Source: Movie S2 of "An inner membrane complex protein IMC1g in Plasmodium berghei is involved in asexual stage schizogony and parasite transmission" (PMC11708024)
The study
The authors characterise PbIMC1g, a member of the alveolin (IMC1) family of cytoskeletal proteins, in the rodent malaria parasite P. berghei. They use a conditional knockdown line, PbIMC1g-cKD, in which the protein carries a 3xHA tag and a DHFR-based destabilising domain. Trimethoprim (TMP) stabilises the fusion protein; without TMP it is depleted.

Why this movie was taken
It belongs to the ookinete motility assay. Ookinetes, the motile stage that invades the mosquito midgut, were taken from 24 h cultures, mixed with an equal volume of Matrigel, sealed under a coverslip and filmed at 19°C. This movie is the [−] TMP condition; a companion movie shows [+] TMP. Single greyscale panel that looks like transmitted light, with no fluorescent marker described for this assay. Methods give one frame every 20 s for 30 min, a figure legend every 10 s; neither fits the 400 frames in the file, so frame timing is unsure. No clock or scale bar is seen in the frames supplied.

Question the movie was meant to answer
How, if at all, does an ookinete cultured without TMP move in Matrigel, in speed and in path?

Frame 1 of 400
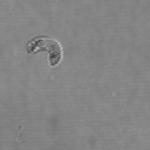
A single *Plasmodium berghei* ookinete, the stage that must cross the mosquito midgut wall, lies embedded in Matrigel, which stands in for the tissue it would penetrate. It has no flagellum or cilia and glides. In work on ookinetes and related stages, adhesins such as CTRP, secreted from micronemes at the apical end, grip the surroundings. Myosin A, anchored in the inner membrane complex beneath the plasma membrane, drives actin and the attached adhesins rearward, so the cell moves forward, often along a helical path. Alveolins such as IMC1g form a filament network under that complex which, with subpellicular microtubules, supports cell shape and stiffness. Without TMP, the tagged IMC1g should be depleted, so the test is whether this parasite still advances, how fast and along what path.

The parasite has developed an elongated, strongly curved body, bent into a hook, so this cell has at least acquired an ookinete-like form. One arm holds dark and refractile granules, probably haemozoin pigment and perhaps crystalloids; the other ends in a smooth, blunt tip. Uneven focus along the body may mean it tilts through the gel. A still cannot show motion or which end leads, and the strong bend alone does not prove a weakened cytoskeleton.

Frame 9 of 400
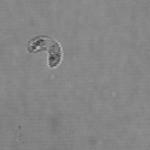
The ookinete is gliding, slowly, along its own curve, so this parasite, cultured without TMP, still has a working motor. The smooth blunt tip creeps forward by roughly a twentieth of the body length, and the granule-filled end draws in behind it, while specks in the surrounding gel stay put. This is therefore movement through the Matrigel, not stage drift or simple stretching. The blunt tip leads, so it is probably the apical end, where the adhesins are secreted.

The bend keeps almost the same place and curvature as the body slides through it, so the cell follows an arc and does not straighten. That is what rearward myosin pulling on gripped adhesins would produce. The granules move with the body but also change in appearance, perhaps because the cell rotates about its long axis as in helical gliding, although a focus change could do the same. Uncertain timing and the lack of a [+] TMP comparison prevent any judgement of whether this pace is reduced.

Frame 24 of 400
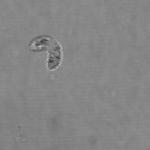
The ookinete keeps gliding along its own arc, and the blunt end still leads. The granules of the trailing arm and the mottled contents of the leading arm both slide forward by roughly a twentieth of the body length, through both halves of the interval, so the motor is carrying the whole body along. The tip itself gains slightly less, and almost all of it in the first half. Contents still arriving behind a tip that hardly advances suggest that the front is starting to dip in depth, although the Matrigel could also be resisting the tip and compressing the front a little. Nearby specks in the gel hold their place. The bend persists, so the parasite still follows a curved path.

The dark granules in the trailing arm move toward the bend and rearrange, while the rear outline turns from tapered to rounded. This fits a slow roll about the long axis, as in helical gliding, though tilting of the rear in depth could look similar. The leading arm also holds dark, mottled contents, so calling its tip smooth overstated the contrast; polarity rests mainly on the direction of travel.

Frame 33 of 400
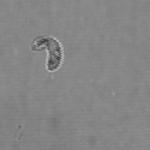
The ookinete is still gliding along its curve, but its two ends are not moving in step. The rear end draws toward the bend by roughly a twentieth of the body length, mostly through the middle and later part of the interval, and the granules follow the arc by about half as much. The leading tip advances by only about one-fortieth of the body length, so part of the rear's apparent shortening may come from it tilting in depth. Adhesin contacts may be releasing at the back while the front gains little ground against the gel, but adhesion is not visible here.

The hook survives this movement, so the cell's cortex probably holds a fairly stable curved shape while the motor carries it forward; how much of that depends on residual IMC1g cannot be judged. The rear narrows and becomes more angular, and the granules shift again, as a slow roll would produce. However, specks in the gel also sharpen, so focus has changed slightly, and the granules are weaker evidence for rotation than the earlier notes suggested.

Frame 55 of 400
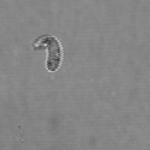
The ookinete's front has nearly stalled, but its rear keeps coming forward at close to its earlier pace. The granules slide another fifteenth or so of the body length along the arc toward the bend, and the rear arm follows and becomes slimmer and more pointed. The leading tip and the contents behind it gain only about a fiftieth, most of it in the first half. The motor is therefore probably still pulling at least the rear of the cell, and the loss of visible headway lies at the front. The Matrigel may be blocking the tip, adhesins there may be gripping poorly, or the front may be pointing into depth.

A rigid body sliding in the plane could not bring its rear forward while its front stays put. The curved cell must be bending more, or part of it must be tilting in depth and shortening in view; transport of the granules inside the cell could add to the effect. The leading arm looks slightly narrower and straighter, as tilting could produce. In other work, ookinetes lacking the alveolin IMC1h change shape strongly as they move [PMC3402405], so a softened cortex is one possibility here, though one cell does not show it. The hook itself persists, so the curvature is probably built into the cell's cortex, although confinement by the gel could also hold it.

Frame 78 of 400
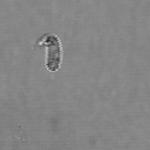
The ookinete is still drawing its rear forward while its front is held. The granules move into the bend by about another twentieth of the body length, and the hooked rear arm shortens in view by a similar amount. The leading tip stays where it was in the gel, and the dark contents just behind it keep almost exactly the same pattern. A roll of the whole cell about the leading arm should have changed that pattern, so it is unlikely here. More probably the rear is tilting in depth, or the middle of the cell is arching as the rear closes on a stationary front.

Gel specks change only a little, so refocusing does not explain the rear's movement, though granules carried along inside the cell could contribute. If the body itself is moving, the motor still works toward the back of the cell, and the front lacks either grip or room to advance. The leading arm also looks straighter, which fits the rear and bend leaving the plane of view.

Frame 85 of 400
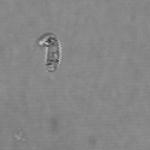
The ookinete makes no visible headway, and the striking change at its front comes largely from a shift in focus. Over the second half of the interval the leading tip loses its sharp rim and looks about a quarter narrower, while dark contents sharpen into two bands behind it. A speck elsewhere in the gel turns from mostly dark to mostly bright over the same frames, so the plane of focus has moved and the tip's change cannot be taken as the cell pitching at this moment.

The shift still reveals posture. The shaft stays crisp and bright-edged while the tip alone loses its rim, so the tip probably lies at a different depth from the shaft, as the leading end of a curved cell starting a corkscrew would. A real constriction, with the parasite squeezing into a tighter space, could also make a step in width, but without forward progress and with focus changing it is less likely. The hook holds its place; the broadening of its outer edge may also be optical.

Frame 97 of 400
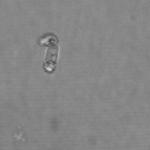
The ookinete's front now appears as a broad, rounded cap with a bright centre and dark rim, displaced toward the hooked side by a few hundredths of the body length and gaining very little ground. Most of the change comes in the first half of the interval, while focus is still settling, as gel specks show, so the new rim is partly optical. The sideways displacement is harder to explain by focus alone and suggests that the front is bending or swinging toward the hooked side. Both ends now look dark-rimmed while the shaft between them has bright edges, so the curved cell probably arches through depth, with its ends at a different level from its middle. A slow corkscrew turn driven by oblique motor pull could produce this posture, as could the rear closing on a front that is held; passive tilting cannot be excluded.

The narrowed tip of frame 85 has regained nearly the shaft's width without passing appreciably farther into the gel, which weakens the constriction idea. The hook rounds up and its point draws in slightly, as foreshortening would produce. The gel specks stay in place, so this is not stage drift.

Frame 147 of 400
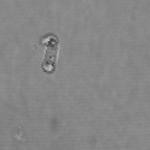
The ookinete has almost stopped: over the longest interval so far, its leading tip gains no measurable ground in the gel, and the turning seen up to frame 97 slows to small adjustments. The front cap broadens and leans slightly farther toward the hooked side, mainly early on, then holds. The hook's point draws in by only a few hundredths of the body length. Dark granules at the bend and behind the cap rearrange modestly, as a slight further roll or tilt could produce, though a gel speck also changes form, so focus may contribute.

A sustained corkscrew would have kept changing the view of this curved cell, so the turn I inferred at frame 97 has stalled and did not become helical progress. Its motor may be idling, or pulling without productive grip, or the gel may be holding the bent body. The cell keeps its hook and sharp outline, so nothing suggests collapse. Whether loss of IMC1g favours such stalls needs the [+] TMP comparison.

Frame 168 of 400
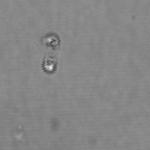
The ookinete remains stalled and has not split in two. Its leading tip and hook keep almost the same places in the gel, and the body stays continuous with only small granule changes until the last few frames. Then the middle of the shaft abruptly loses its outline while both ends broaden. Specks elsewhere in the gel change at the same moment, so this is a focus shift and not severing, collapse or sudden motion.

The shift still tells us about posture: the shaft passes through a level of minimal contrast while the ends stay dark-rimmed. The middle and ends therefore probably lie at different depths, which supports the arch proposed at frame 97, although local differences in thickness or contents could contribute. Since refocusing alone broadens the cap, the broadening at frame 147 is weak evidence for turning. The parasite seems to be held in a bent, three-dimensional shape without productive gliding; whether its motor is idle or its grip is failing cannot be told.

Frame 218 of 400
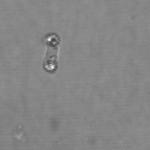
The ookinete stays almost stalled through another long interval. Its leading tip gains no ground, and the slight withdrawal of the tip's edge, a few hundredths of the body length, is too small to call backward gliding because focus is still recovering. The shaft's bright-edged outline returns gradually over most of the interval, so one continuous body joins the two dark-rimmed ends. This confirms that the gap at frame 168 was optical, and again fits a cell arched through depth.

Inside the shaft, the dark spot behind the front cap becomes a small loop again. The same loop was there just before focus shifted, so it marks a fixed feature of the cell coming back into view and is not evidence for rolling or moving contents. The faint point of the hook draws in by only about a fiftieth of the body length, so the rear has nearly stopped too. The parasite keeps its form. Weak motor force, poor grip or confinement by the gel could hold it here, and slow movement along the line of sight could go unseen.

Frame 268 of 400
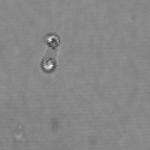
The ookinete's front is moving again, although it makes no forward gain in the plane of view. The front cap swings toward the hooked side by about a twentieth of the body length, mostly in the second half of the interval, while gel specks stay put. The hook's point draws in by a few hundredths of the body length over the same time, so the rear is not quite still either. The cell is therefore moving itself or being turned, not drifting with the stage.

The loop behind the cap merges into it, leaving a rounder ring whose centre is brighter and rim darker, and the rear granules gather nearer the shaft. Focus is nearly steady here, so the front is probably leaving the focal plane and being seen more nearly end-on. The shaft's edges also fade, as its middle would if the arched cell tilted. Slow corkscrew gliding into depth could produce this swing, as could residual motor pull against a poorly gripped or confined front; passive relaxation of the gel remains possible. The unchanged outer span of the cell argues against overall shortening in view.

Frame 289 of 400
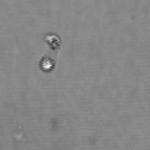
The ookinete's granules are leaving the bend and entering the shaft, while its front keeps swinging. The dark cluster stretches into a slanted band beside the shaft, and the paler rear end behind it now shows as a distinct rounded hook. The hook's point reopens only slightly toward the hooked side, by about a fiftieth of the body length and after drawing in a little first. Its reappearance therefore owes more to granules moving off it than to the rear swinging back.

The front cap drifts about one-thirtieth of the body length in the same sideways direction, closing into a ring with a bright centre, as an end pointing nearly along the line of sight would. Gel specks barely change, so focus alone is a poor explanation. Contents passing forward through the bend while the front turns end-on fit slow gliding along a curved path into depth. Granule movement inside the cell, or a small roll of the rear, could look much the same, and no full turn is visible.

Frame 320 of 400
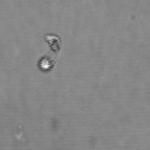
The ookinete's front is still swinging while its granules advance along the shaft behind it. The front cap moves another thirtieth or so of the body length toward the hooked side, in small steps, with no forward gain in view. This sideways drift has kept one direction since frame 218, so a brief elastic recoil of the gel is unlikely; slow motor pull or gradual creep of the gel could sustain it.

The rear granules spread toward the front by a few hundredths of the body length and open into a pale-centred, dark-edged outline, while the outer bend of the hook hardly moves. The cell's contents are thus passing forward round a bend that stays in place, as in a body following its own arc. The cap's ring also loosens on its shaft-facing side. Focus is steady, so the changes belong to the cell, but tilting that brings more of the rear shaft into view, or granules shifting inside, could still contribute. The hook's point draws in slightly and the front never reverses.

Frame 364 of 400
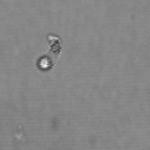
The ookinete is drawing its rear forward through the bend. The hook's point withdraws by roughly a twentieth of the body length, and the dark granules move nearly as far along the shaft toward the front, throughout the interval, while the outer bend and the gel specks barely move. The front cap shifts slightly farther toward the hooked side in the first half and then turns slightly rearward, and its ring closes where it meets the shaft.

With the front pointing nearly along the line of sight, the cell is probably gliding slowly into depth with little visible advance, so my earlier statements of no forward gain apply only to the plane of view. A cap that first swings sideways and then back also fits an end tracing part of a circle, as a corkscrew seen along its axis would. Tilting, with granules shifting inside, could produce a similar picture, and the small change in the cap's focus argues against a large advance. No full turn is seen.

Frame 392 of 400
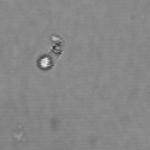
The ookinete keeps drawing its rear forward round the old bend while its front holds. The hook's point withdraws by about a fifteenth of the body length, mostly after the first third of the interval, and the granules travel a similar way along the shaft. The outer edge of the body at the bend shifts slightly outward, to about where the cell's convex side lay at the start of the movie, so the body may simply be passing along the same arc.

The front cap edges rearward in view by a few hundredths of the body length, while its ring widens a little with focus steady, as an end moving farther from the focal plane would. The distance between granules and cap therefore shrinks, and the front part of the cell must be steeply tilted or compressed. Slow gliding into depth, with the rear following, explains this best. A roll or tilt of the rear could help, and the granules open into a pale-centred zigzag that a change of view would produce. Linking the slow pace to IMC1g loss requires many [−] and [+] TMP cells.

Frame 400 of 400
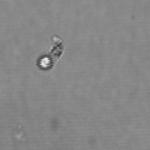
The ookinete ends the movie with its rear still drawing forward. The hook's point withdraws by another few hundredths of the body length in only a few frames, a pace comparable with the early gliding, while the front cap holds position in the gel. The granule zigzag closes into a denser, crossed cluster mostly in the first half of this short interval, and the shaft's outer edge reappears. A small roll or tilt would do this, and slight refocusing may help, so the granule pattern alone cannot show rotation.

The reappearing edge shows that the body is still continuous and curved, with no sign of collapse. This cell, cultured without TMP, can still move: its rear and granules have advanced along the arc while its front turned end-on. The travel was slow and interrupted, and no visible helical turn was completed. Weak force transmission through an IMC1g-depleted cortex is one possible cause; poor adhesin grip, gel confinement and undetected movement in depth remain others.

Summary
An ookinete glides by gripping its surroundings with secreted adhesins, which myosin A beneath the plasma membrane pulls rearward; alveolins such as IMC1g support the cortex behind that motor. This parasite, cultured without TMP, crept blunt end first along its own arc. Its tip gained about a tenth of the body length and stopped advancing in view by about frame 44. The rear and granules kept coming at nearly the same pace until about frame 78, so the cell bent more or tilted in depth. A focus shift around frames 72–97 then changed the look of the tip, which became a dark-rimmed cap.

The cell nearly paused between frames 97 and 268. After that, with focus steady, the granules left the bend and passed into the shaft, the rear point followed, and the front ring swung sideways and widened as an end pointing into depth would. By frame 400 rear and granules had moved about half a body length along the arc. Slow gliding along a corkscrew path, interrupted by a long near-pause, explains this better than turning in place, though tilt and granule transport could contribute. Frame timing is unsure.

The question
Largely answered for this one cell. It moves, blunt end first, on a curved path that is probably the start of a helix heading into depth, but it completes no visible turn. Its progress is about half a body length in 400 frames. The [+] TMP companion cell travels about one and a half body lengths in 351 frames. Its front also leaves the focal plane (about frames 90–165), but it returns to view and the cell has moved on by about frame 215. Per frame, the [−] TMP cell is therefore roughly three to four times slower, if both movies have the same frame interval, and it stays end-on far longer. Movement in depth is not counted in either.

Absolute speed cannot be given safely. If each file spanned 30 min and the cells are 10–12 µm long, this cell would move about 0.2 µm/min, but the [+] TMP cell would reach only about 0.6 µm/min, against 4.6–10.5 µm/min reported for wild type [PMC12607714, PMC4286792]. The frames may therefore be closer in time than stated. The direction of the difference fits loss of another alveolin, IMC1h, which slowed ookinetes from 6.8 to 3.0 µm/min and removed their helical path [PMC3402405]. One cell per condition cannot show that IMC1g depletion is the cause.

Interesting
1. The rear and granules follow one arc while the front turns end-on (frames 55, 268, 400). The motor may still drive helical gliding, mostly in depth. Moderately sure, because the [+] TMP cell passes through a similar posture; tilt or granule transport could mimic it. Test with timed z-stacks of a membrane-labelled parasite, tracking both ends and the handedness of the path.

2. Progress nearly halts between frames 97 and 268, then recovers to something like its early pace by frame 400. Adhesin grip or motor force may fail intermittently, or the gel may block the tip. The uneven pace is clear, the cause is not. Test with traction measurements in gels of different stiffness, plus cytochalasin D to separate motor activity from passive gel creep.

3. Between frames 44 and 78 the rear advances by nearly a tenth of the body length while the front and its contents stay fixed. A stiff cell gliding in the plane could not do this, so the cortex may be folding or the cell tilting. Low confidence in a soft cortex, although IMC1h-lacking ookinetes do deform as they glide [PMC3402405]. Test by comparing three-dimensional curvature and length along the body in [−] and [+] TMP cells.

